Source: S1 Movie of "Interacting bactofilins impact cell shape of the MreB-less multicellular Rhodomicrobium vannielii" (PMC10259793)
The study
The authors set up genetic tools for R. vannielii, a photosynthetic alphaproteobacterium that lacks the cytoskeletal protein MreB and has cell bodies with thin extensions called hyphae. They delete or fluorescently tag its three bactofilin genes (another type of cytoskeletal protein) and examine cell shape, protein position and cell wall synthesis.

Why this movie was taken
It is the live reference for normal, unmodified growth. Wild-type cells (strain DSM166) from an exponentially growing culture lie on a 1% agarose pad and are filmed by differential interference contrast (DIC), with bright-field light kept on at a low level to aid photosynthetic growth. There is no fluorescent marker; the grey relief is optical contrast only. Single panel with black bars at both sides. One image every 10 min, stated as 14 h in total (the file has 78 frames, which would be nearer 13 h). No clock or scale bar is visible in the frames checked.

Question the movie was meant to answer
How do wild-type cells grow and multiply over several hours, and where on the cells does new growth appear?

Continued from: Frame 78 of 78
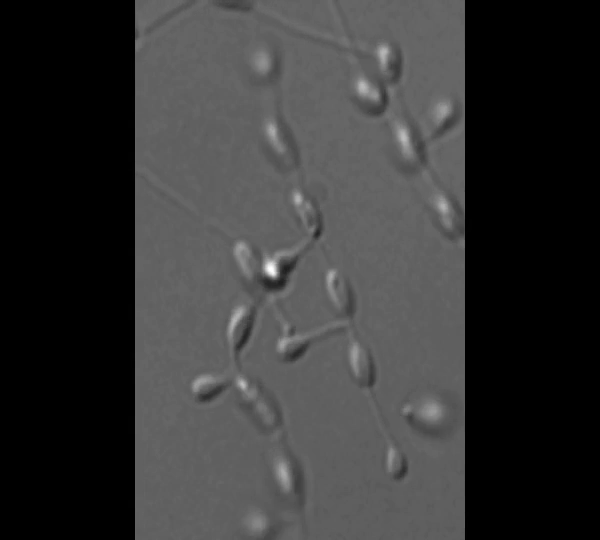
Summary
*R. vannielii* multiplies by budding at the ends of hyphae. A cell body extends a thin hypha, the tip rounds into a bud, and the bud elongates into a new cell body, while the mother stays nearly constant in size (the first mother's length varies by about 10% either way, without trend). The central cell's tip formed a knob at about 50 min, was clearly budding by 2 h 50 min and had an ovoid, nearly mother-length daughter by 4 h 30 min. The daughter began its own hypha at the opposite pole at about 5 h 50 min and formed a knob by 6 h 40 min. The mother opened its second pole at about 6 h 10 min and was budding there by 7 h. By 9 h 50 min the granddaughter was extending a hypha, and by about 10 h 50 min so was the mother's second bud. Side branches opened on existing hyphae, near older cell bodies, from about 9 h 40 min to 10 h, and were budding by 11–12 h. The compact cell and the paired cells' chain followed similar courses, and two long hyphae that had been nearly idle for 7 h or more also budded. By 12 h 50 min isolated cells had become branched chains, with no clearly observed separation of a daughter. Wall synthesis and its positioning machinery are not visible in DIC.

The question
The movie answers clearly how the cells multiply, and partly where they grow. New hyphae arise at free poles and at branch points on hyphae; net expansion is then seen in the swelling tips and elongating buds. Frames 2–28 show tip to bud to ovoid daughter; 36–43 show the daughter starting its own cycle and the mother using its other pole; 45–60 show repeated budding; 59–78 show branching and branch buds. Mother bodies show no resolvable enlargement, although focus shifts hide small changes. The movie cannot show where wall is inserted within an elongating bud or hypha, because outlines reveal net expansion, not synthesis. This matters for the tubes: in the related *Hyphomonas neptunium* the stalk grows from its base, and only the bud is a growth zone at the end (PMC10945521). It also shows no confirmed swarmer release.

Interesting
1. Branches arise near the mother's end of a connecting hypha (frames 59–78). In earlier descriptions, a plug forms in the hypha to a mature offspring, and a parent can then branch from that hypha or use its other pole, making one offspring at a time (PMC10720471). The central mother fits this order: first bud, opposite pole, then probably a branch. A polarity mark may persist at the branch site. I am fairly sure of the position for the daughter and compact cell, less so for the mother. In the paper's S2 movie, tagged BacA lies near the hyphal tip and then at the bud neck in two cells; imaging it at branch sites, with pulse labelling by fluorescent D-amino acids, could test this.

2. Buds form on hyphae of very different lengths, from the compact chain's short stub to the long incoming hypha, whose tip had advanced little in 7 h (frames 45–53, 72). Cell-cycle stage or resources, rather than tube length, may trigger budding; an idle tip might also be waiting after releasing an earlier offspring. I am confident of the variation but not the cause. Hyphal length at first swelling could be measured across many cells with a DNA-replication or chromosome marker.

3. The first daughter took about 5 h from knob to own hypha, the mother's second bud about 3.5 h and the granddaughter about 3 h, while mother and daughter restarted nearly together (frames 36–43). Recovery on the pad or shared resources could explain this. Confidence is low, with few cells. Pre-adapted pads, more lineages and photobleaching of a diffusible fluorescent protein across hyphae would help.

